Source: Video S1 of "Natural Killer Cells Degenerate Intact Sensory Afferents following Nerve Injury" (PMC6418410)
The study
The authors ask how natural killer (NK) cells, a cytotoxic type of innate lymphocyte, interact with sensory neurons of the dorsal root ganglion (DRG), in culture and after peripheral nerve injury in mice.

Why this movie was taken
It is part of the first culture experiments, which compare embryonic and adult DRG neurons. Here, DRG neurons from embryonic day 15 C57BL/6 mice, cultured for one day on a coated glass-bottom dish, are filmed with NK cells added just before imaging. The NK cells come from spleens of adult NKp46-YFP reporter mice and were stimulated with interleukin-2 for 48 h. Magenta: DiI, a membrane dye labelling the DRG neurons. Green: YFP in NK cells. Grey: transmitted light (DIC). Single confocal plane, one panel. The printed clock runs from 0 to 199 min over 200 frames, about 1 min per frame. Scale bar 50 µm.

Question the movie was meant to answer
How do stimulated NK cells move and interact with embryonic DRG neurons, and do the neurites and cell bodies change over time?

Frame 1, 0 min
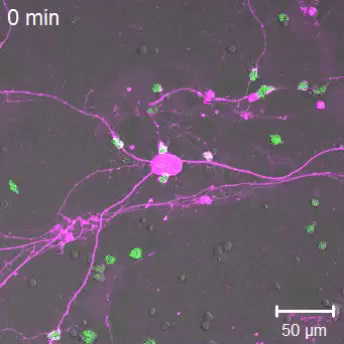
The culture pairs sensory neurons with killer lymphocytes. Embryonic DRG neurons, one day after dissociation, are regrowing neurites, which depend on an intact membrane, microtubules and axonal transport. NK cells crawl over surfaces and sample other cells by touch, weighing activating against inhibitory receptor signals. When activation wins, they form a synapse and release perforin and granzymes. Two days of IL-2 normally arms them and lowers that threshold, so the experiment asks whether these neurons are tolerated or attacked, and whether neurite and cell body are equally vulnerable.

At the start, the central neuron looks intact: its soma, roughly 25 µm across, is evenly DiI-labelled with a smooth outline, and its main neurites run unbroken for over 100 µm. Contact has already begun, with YFP-positive NK cells pressed against opposite sides of the soma and others sitting along neurites, while many remain free on the substrate, some with irregular outlines suggestive of crawling. DiI overlaps YFP in several contacting cells, which could be simple apposition or membrane already taken up by the NK cells; one frame cannot decide. Thin beaded processes, a tangled neurite mass and scattered DiI-positive fragments are also present, probably partly from dissociation, so later damage must be judged against this baseline.

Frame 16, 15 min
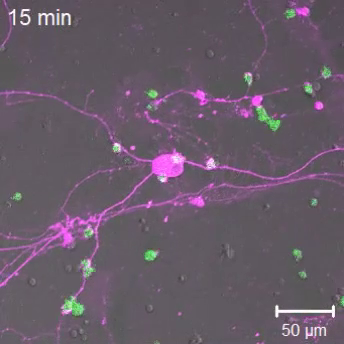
The NK cells are now gripping and crawling along the neurites, and the thinner connections are giving way first. Two free NK cells reached the descending neurite by about 5 min, while the cell further along it joined a neighbour and the pair moved roughly 30 µm toward the soma. The once straight neurite now bends at these contacts and looks thinner beyond the pair, suggesting adhesive pulling, lost substrate anchorage or early weakening, though a slight focus shift could contribute to the thinning.

The beaded process reaching the NK cell above the soma lost that connection between about 5 and 8 min; traction or local membrane damage could both do this, and it was already fragile. That NK cell then slid over the soma to the root of the rightward neurite, while its partner below stayed put.

The soma remains smooth and DiI-filled, so contact has not caused visible collapse. DiI persists on the crawling NK cells, making membrane uptake more plausible, though adherent fragments remain possible.

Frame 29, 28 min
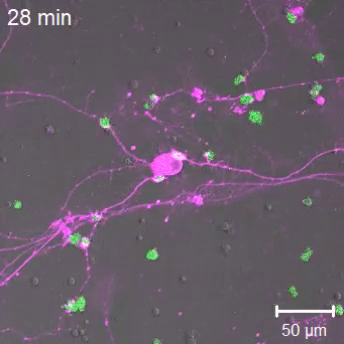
The NK cells are now leaving damaged-looking neurite in their path. Two of them on the descending neurite held their place until about 17 min, then crawled roughly 20 µm toward the branch point within 4 min. The segment they had occupied, continuous and mostly smooth at 15 min, is now a thin string of beads. Other main neurites stay comparably sharp, so focus alone is a poor explanation. Beading probably reflects local cytoskeletal failure and stalled transport; calcium entry through perforin pores could cause it, but so could membrane tension from traction. A third NK cell has settled on the branch point, and the segment below it is thinning too.

Contact does not always sever: one NK cell crawled about 25 µm outward along the upper left neurite, which remains connected. The soma also stays smooth and DiI-filled, although its lower NK cell has flattened against it beside the neurite root, perhaps strengthening adhesion.

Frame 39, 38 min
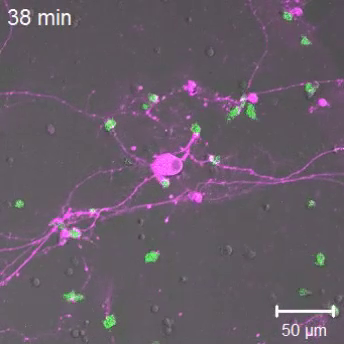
The NK cells are now pulling on the neuron hard enough to reshape it. The one at the root of the rightward neurite held its place until about 33 min, then crawled away from the soma, drawing out DiI-positive strands nearly 30 µm long by 38 min. The neurite's base is dragged into a sharp bend, so adhesion must be strong enough to transmit the NK cell's actin-driven traction; the strands are probably displaced neurite plus stretched membrane. The lower NK cell has also moved outward, drawing a short stub from the soma. Yet the soma stays rounded and DiI-filled, with no visible collapse.

The beaded descending neurite has now broken below the branch point, so beading preceded loss there. The upper left neurite, previously spared, is thinner and patchy between its NK cell and the soma, while the distal rightward neurites remain sharp. Traction clearly contributes, but these frames cannot show whether perforin or granzymes weakened the neurites first.

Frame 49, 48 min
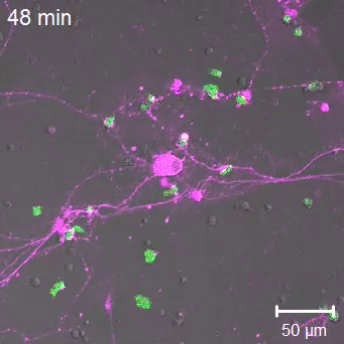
The NK cells are easing their pull without breaking contact, and the soma outlasts the forces that reshaped it. The lower one crawled outward from about 40 min and reached the neurite below, but a DiI-filled bulb roughly 7 µm across still lies between it and the soma. This could be a membrane bleb or a pulled-out neurite stump; neither proves perforin injury. The upper NK cell held its drawn-out strand until about 46 min, then moved back toward the soma as the strand shortened and thinned, with a DiI-bright ball now on its far side. The shortening suggests released tension, and the ball could be neuronal membrane stuck to the cell, though engulfment is not shown.

The soma remains rounded and DiI-filled. The upper left neurite, however, has gone from patchy to broken beads, and the upper rightward process has gained beads and a gap near its DiI-positive cluster. The rightward neurite stays continuous while an NK cell crawls about 12 µm along it, so outcomes still differ between neurites, probably reflecting contact history or calibre.

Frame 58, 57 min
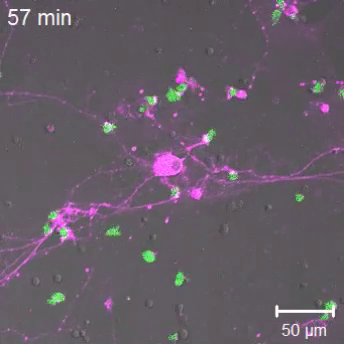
The upper NK cell has resumed pulling on the neuron after a pause. It sat rounded beside the soma until about 54 min, then crawled away again, drawing a DiI-positive strand about 20 µm long within 3 min. The DiI-bright ball now lies at its rear, where the strand attaches, so the ball is probably tethered neuronal membrane rather than released debris.

Below, the bulb has shrunk into a thin link to the lower NK cell. A pulled neurite stump or partly withdrawn bleb fits better than a stable bleb; membrane uptake is possible.

The distal beaded process far to the right, still traceable at 52 min, broke by about 54 min around its resident NK cell, and the beaded link between the upper clusters is also gone. Yet three NK cells gathered at the neurite tangle without visibly severing its thick bundles, and the soma stays rounded and DiI-filled. Already beaded neurites therefore still fail first, although traction and cytotoxic injury remain inseparable here.

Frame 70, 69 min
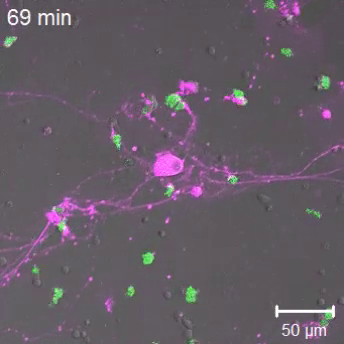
The upper NK cell is now drawing out far more of the neuron. Between about 61 and 67 min it crawled away from the soma at roughly 5 µm/min, then joined an NK cell beside the upper DiI-positive cluster, lengthening its strand to about 40 µm. The strand kept its bend when the NK cell turned, so it has probably stuck to the dish or gone slack. It looks too broad for a simple membrane tether, so it probably contains neurite material as well, and its base near the soma has faded.

The lower NK cell has lost its visible link to the soma but still carries DiI, consistent with torn-off or ingested membrane. At the upper right, another NK cell left its cluster and passed along the beaded process, which is now isolated beads.

The thick neurite bundles persist, and the soma stays rounded and DiI-filled. It is still withstanding traction, although retained membrane dye does not prove viability.

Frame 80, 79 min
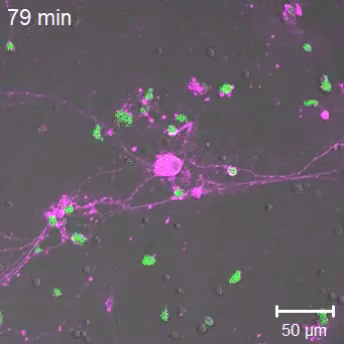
The NK cell pulling on the upper strand has reversed course without letting go, folding the strand back on itself. From about 69 to 74 min it turned back toward the soma while its companions split off to the side. The bend stayed almost fixed, so the strand is probably stuck to the dish there. The segment the NK cell holds is still thick, about 16 µm long, while the part leading to the soma is a faint thread, suggesting it is stretched or nearly severed.

The lower NK cell again shows a DiI-positive link to the soma from about 74 min, so the link I called lost was probably out of focus or has re-formed. The NK cell on the rightward neurite shifted sideways by about 5 µm after 77 min, drawing one strand away from its bundle without breaking it. Another, at the upper right, carried its DiI-positive piece along, consistent with firmly attached or partly ingested membrane.

The soma remains DiI-filled but looks slightly rougher at its edge, too little to call injury.

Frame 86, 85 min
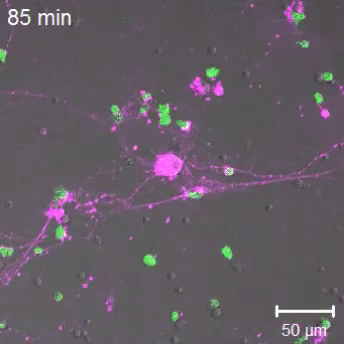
The NK cells are now gathering up pieces of the neuron's periphery and sometimes dropping them. The upper one crawled back to the strand's bend between about 81 and 83 min, and the thick segment collapsed into a compact DiI-positive mass around it. The thread to the soma is now barely traceable, yet the mass still sits at the bend, so the strand was probably slackened and gathered there rather than carried off; engulfment remains unproven.

The lower NK cell moved along the neurite to a DiI-bright swelling after about 83 min and lost its visible link to the soma again, leaving a small stub there. Another NK cell crawled off its DiI-positive piece, leaving it beside the upper cluster, so at least that piece was stuck to its surface rather than ingested.

As NK cells moved off in different directions, the neurite tangle also opened: a side strand has largely disappeared and a gap separates the tangle from its beaded neighbour. The distal right branch looks more beaded, without an obvious YFP-bright cell there, perhaps spreading degeneration or a focus change. The soma stays DiI-filled and uncollapsed.

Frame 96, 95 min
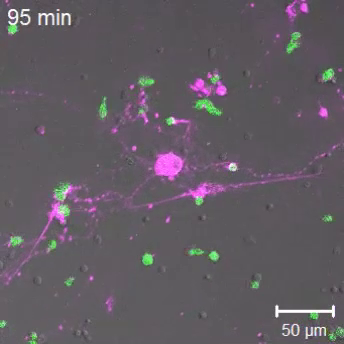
The upper NK cell is stretching the gathered strand again. It lingered near the bend until about 90 min, then crawled sideways and drew out roughly 16 µm of DiI-positive strand by 95 min. The bend held, and a limb toward the soma is visible again, so the strand is probably still anchored to the dish.

The upper rightward neurite, continuous at 85 min, is now mostly beads beyond its resident NK cell and faint toward the soma. Prolonged contact has therefore probably stopped being tolerated, though local traction and cytotoxic injury both fit. The thicker bundle below persists, but its distal tip has faded back about 10 µm, perhaps retraction or focus, while the NK cell at its swelling rounded up and shifted to its edge.

Another NK cell climbed onto the neurite tangle by about 90 min, and fewer strands remain in the bundle below. The soma stays DiI-filled without an NK cell on it.

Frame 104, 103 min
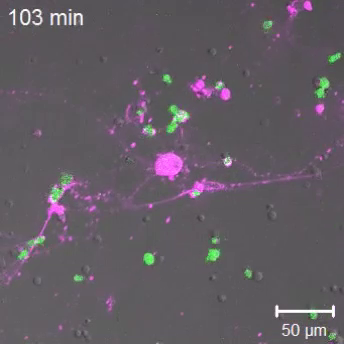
Several NK cells have converged on the pulled-out neuronal strand and finished it off. Its original holder kept crawling away until about 98 min, lengthening the held segment to roughly 25 µm, and a second NK cell joined it. NK cells from beside the upper DiI-positive cluster then reached the anchored bend by 99 min. The strand stretched between the two groups and thinned at 99–100 min; by 101 min it was gone. DiI-positive material now sits on NK cells at both ends, with only a faint stub toward the soma. The timing favours traction, probably on already weakened material, although its DiI could be surface-bound or ingested.

On the lower bundle, the NK cell moved from the swelling's edge onto it around 102 min; the swelling has compacted, and the strands beyond look sparser. Two NK cells have also settled on the neurite below the tangle, whose distal part is fainter.

The soma keeps its size and stays DiI-filled, so periphery and cell body are still diverging. The round DiI-poor area in it, probably the nucleus, has almost filled in; a shift of the soma relative to the focal plane or movement of dye into the cell could do this.

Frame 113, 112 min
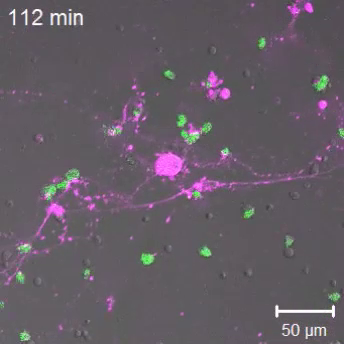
The NK cells are now carrying off neuronal fragments and pulling apart more of the periphery. The one holding the remains of the drawn-out strand lost its faint stub toward the soma by about 106 min, then crawled roughly 15 µm with the DiI-positive piece. The piece trailed as a short projection at 109–110 min before other NK cells gathered around it, so much of it is probably surface-bound rather than ingested.

After 106 min the NK cell on the upper rightward neurite moved about 8 µm sideways, tenting the neurite without breaking it. Its beads are therefore still linked by membrane that bears tension.

At the tangle, NK cells moved away from the DiI-bright swelling, leaving only a faint thread between the two. The neurite below thinned where two NK cells had sat before moving outward.

The thick bundle's distal end is visible again, so its earlier fading was probably focus, not retraction. The soma remains rounded and DiI-filled; fine projections at its edge are not clear injury.

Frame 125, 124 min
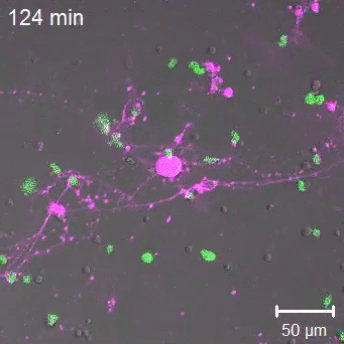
The NK cells have released the torn neuronal piece and moved on to new contacts, including the soma. The group around the piece dispersed by about 118 min, leaving it bare on the dish, so at least this remnant was not ingested. One NK cell returned by 120 min, straightened the piece to roughly 17 µm, then left it and settled on the upper edge of the soma by 124 min.

The tented upper rightward neurite has given way where its NK cell was pulling. That cell drew DiI-positive material outward until about 122 min, and two minutes later carried a fragment clear, while a newcomer stretched along the proximal beads. Traction on an already beaded neurite explains this, without excluding earlier cytotoxic injury. NK cells are also stretching the upper DiI-positive cluster.

The thread joining the tangle to its bright swelling has become clearer, so that neurite is still continuous, and the thick bundle persists. The soma remains DiI-filled but has been losing its corners since about 117 min, as if its neurites no longer hold it stretched.

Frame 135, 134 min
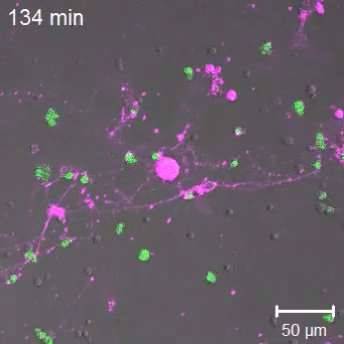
The soma contracts as an NK cell re-engages it. Within about 3 min of that contact at 124 min, its outline went from angular to nearly circular, its section shrank by roughly a fifth, and it settled about 3 µm away from the NK cell; it has not recovered. Nearby bundles and debris kept their place, so a focus or stage shift alone is a poor explanation. Having lost most of its neurites, the cell body may have rounded up when its last attachments gave; membrane injury, active contraction or lifting off the dish could also do this, and DiI cannot choose between them. The NK cell moved roughly 10 µm around the surface by about 131 min and drew a short DiI-positive projection with it, either tethered membrane or a neurite stump.

The thick rightward bundle's distal stretch, continuous at 124 min, now stops at an NK cell, with beads and DiI-positive debris nearby. Severing, displacement or a change in focal height could explain that.

Below the bright swelling, NK cells climbed onto the descending strands; the bundle now bends sideways at one of them. Another crawled nearly 50 µm to a beaded side branch without visibly breaking it. The neurite from tangle to swelling held, so not every tug breaks a process.

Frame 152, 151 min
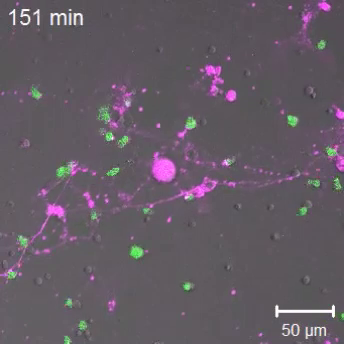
A second NK cell pushes onto the soma, which again shifts and shrinks while its neurites keep degrading. It reached the right side of the soma by 141 min and had spread over its upper surface by 142 min. The soma was moved about 3 µm and did not return, while nearby debris stayed put, and its section came out nearly a tenth smaller once both NK cells moved off toward the upper cluster. Loss of neurites has therefore probably weakened its anchorage, and each contact now leaves it rounder and smaller; whether this is detachment, contraction or injury cannot be told from DiI. The projection drawn from its surface stretched to about 15 µm by 148 min, then shortened to a stub by 151 min, fitting an elastic tether or neurite stump, though some material may have torn away.

The neurite from tangle to bright swelling is now a faint thread, and NK cells have dragged the descending bundle sideways without breaking it. The thick rightward bundle's visible end is still shorter and more beaded after its NK cell left, although a faint trace may continue beyond it. Yet an NK cell parked near its base all interval has not severed it.

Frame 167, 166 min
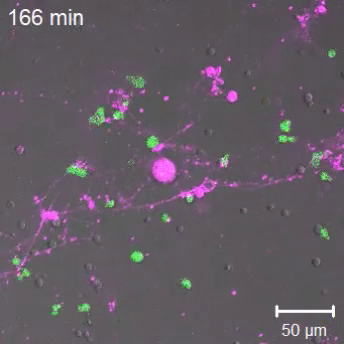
An NK cell has resumed pulling on torn neuronal material and has probably plucked the stub off the soma. After 154 min it crawled back toward the cell body, reaching its upper edge by about 158–161 min and drawing out a DiI-positive strand over 30 µm long. The strand's far end stayed where the NK cell had been, so it is probably stuck to the dish. When the NK cell stepped away by 164 min, the stub was gone and a DiI-bright piece sat between them. The soma remains smooth, rounded and in place, so losing this projection left no visible rupture.

The beads beyond the NK cell on the upper rightward process have disappeared while the thick bundle nearby persists, favouring real loss over focus. Around the tangle, DiI-positive material has been gathered against NK cells. The bright swelling drifted about 6 µm toward the descending bundle, suggesting that pull from the bundle now outweighs its weakened link to the tangle.

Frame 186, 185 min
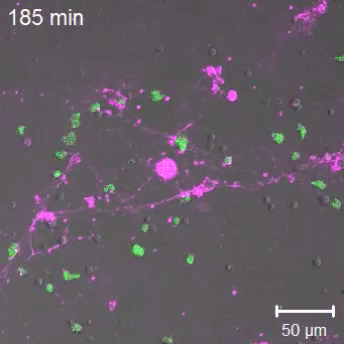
The NK cells have pulled on the soma again, and it has contracted a third time. The upper one crawled from the soma's upper edge across to its right side, carrying the DiI-bright piece and stretching a strand back to the upper cluster by about 176–179 min. It then pressed onto the soma. By 182 min the soma had been displaced about 3–4 µm toward it and bore small knobs; at 185 min, with the NK cell just clear, the soma had partly sprung back, but its section was about 15% smaller and its edge rough. Nearby structures stayed put and sharp, so a focal shift is unlikely. Repeated shrinkage and rounding now fit a failing cell, with early blebbing or torn membrane at its edge; loss of adhesion could also contribute, and retained DiI cannot show viability.

The descending bundle lost its clear course beyond the side branch at about 171 min, when an NK cell crawled off its end. By 183–185 min the remaining length had bent into the side branch at a sharp kink, as if freed from its anchorage, with only faint strands further out. To the right, a faint beaded thread still reaches the far cluster, so that bundle is not wholly severed.

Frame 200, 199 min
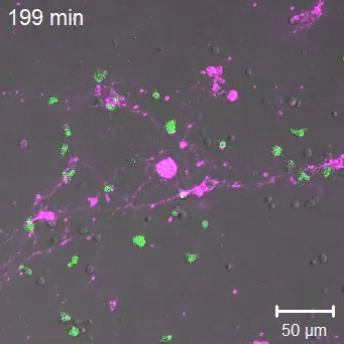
The NK cells end the film still tugging on torn neurite, while the soma has shrunk without bursting. The upper NK cell kept worrying the DiI-bright piece until about 194 min, then left it as a compact ball by 197 min and crawled toward the upper cluster. That piece was therefore mostly surface-held rather than engulfed. The soma stayed in place, rough-edged and without growing blebs, and shrank slightly further even with no NK cell on it; its section is now roughly 40% below that at 120 min. Rapid lysis does not fit, but shrinkage and rounding suggest that the cell body is injured or dying.

On the descending bundle, an NK cell crawled about 25 µm back to the bright swelling and the sharp kink relaxed. Faint beaded distal strands are still visible; the side branch is now thinner and more beaded. Two NK cells have settled on the far rightward thread, where a gap has probably opened.

Overall, fine neurites fragmented first, the soma contracted later, and the thick bundle near the soma persisted. NK traction clearly contributed; without a no-NK control or a cytotoxicity marker, this movie cannot separate it from granule-mediated injury or background degeneration.

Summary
IL-2-stimulated NK cells crawl, adhere to DiI-labelled membrane and pull with actin-driven force, while neurites rely on an intact membrane, cytoskeleton and anchorage to the dish. At 0 min the central neuron has a smooth, angular soma and long unbroken main neurites, already touched by NK cells. By 28 min the descending neurite is beaded where two NK cells had sat, and by 38 min it has broken. The upper left neurite follows by 48 min and is mostly scattered beads by 95 min. From 33 min one NK cell draws out a strand from the neurite root; other NK cells join, and the strand parts at about 101 min. The upper rightward neurite beads by 95 min and gives way around 124 min. The soma keeps its size until about 120 min, then contracts in three steps, each during NK contact (124–127, 141–143 and 181–186 min). It ends nearly circular, rough-edged and about 40% smaller in section, but does not burst. The thick bundle near the soma thins yet persists to 199 min.

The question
Largely answered. The NK cells are motile, repeatedly engage neurites and soma, hold on for minutes to tens of minutes, and pull, release and return. The neurites change greatly: smooth at 0 min, they are beaded or broken at 28–48 min and mostly fragmented at 95–134 min. The cell body changes later, rounding and shrinking from 124 min. Nearby structures stay put and sharp through these steps, and a soma in the companion film of adult neurons keeps its size for 199 min. The shrinkage fits the cell death named in the movie's legend, but retained DiI neither proves nor excludes it. Visible pulling and breakage at 97–101 and 120–124 min show that NK traction contributes. The movie does not show whether NK cells start the damage: it has no neuron-only or unstimulated-NK control and no death, calcium or granule marker. It follows one main soma in one focal plane.

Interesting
1. The soma contracts each time an NK cell presses on it late in the film, though contact for the first half hour left its size unchanged. Losing its neurites may have removed the tension that kept it spread, or injury may have accumulated. The steps are clear, their cause unknown. Test with calcium and viability dyes, perforin-deficient or actin-inhibited NK cells, and laser-cut neurons without NK cells.

2. The upper left neurite's far segment, still traceable at 48 min, is faint beads by 95 min, after its link to the soma failed. In cut DRG axons the late calcium rise that precedes fragmentation takes hours [PMC8973397], so direct injury may be spreading faster. Low to moderate confidence; earlier contact and a focus dip near 100 min contribute. Test with calcium imaging, a laser-cut control and Sarm1-null neurons.

3. NK cells repeatedly return to torn neuronal material, and several converge on one strand (99–112 min). Exposed ligands or chemoattractants could recruit them; chance is possible. Low to moderate confidence. IL-2-primed human NK cells fragment human sensory neurites through NKG2D [PMC12853809], so test NKG2D blockade while tracking NK cells around laser-cut neurites.

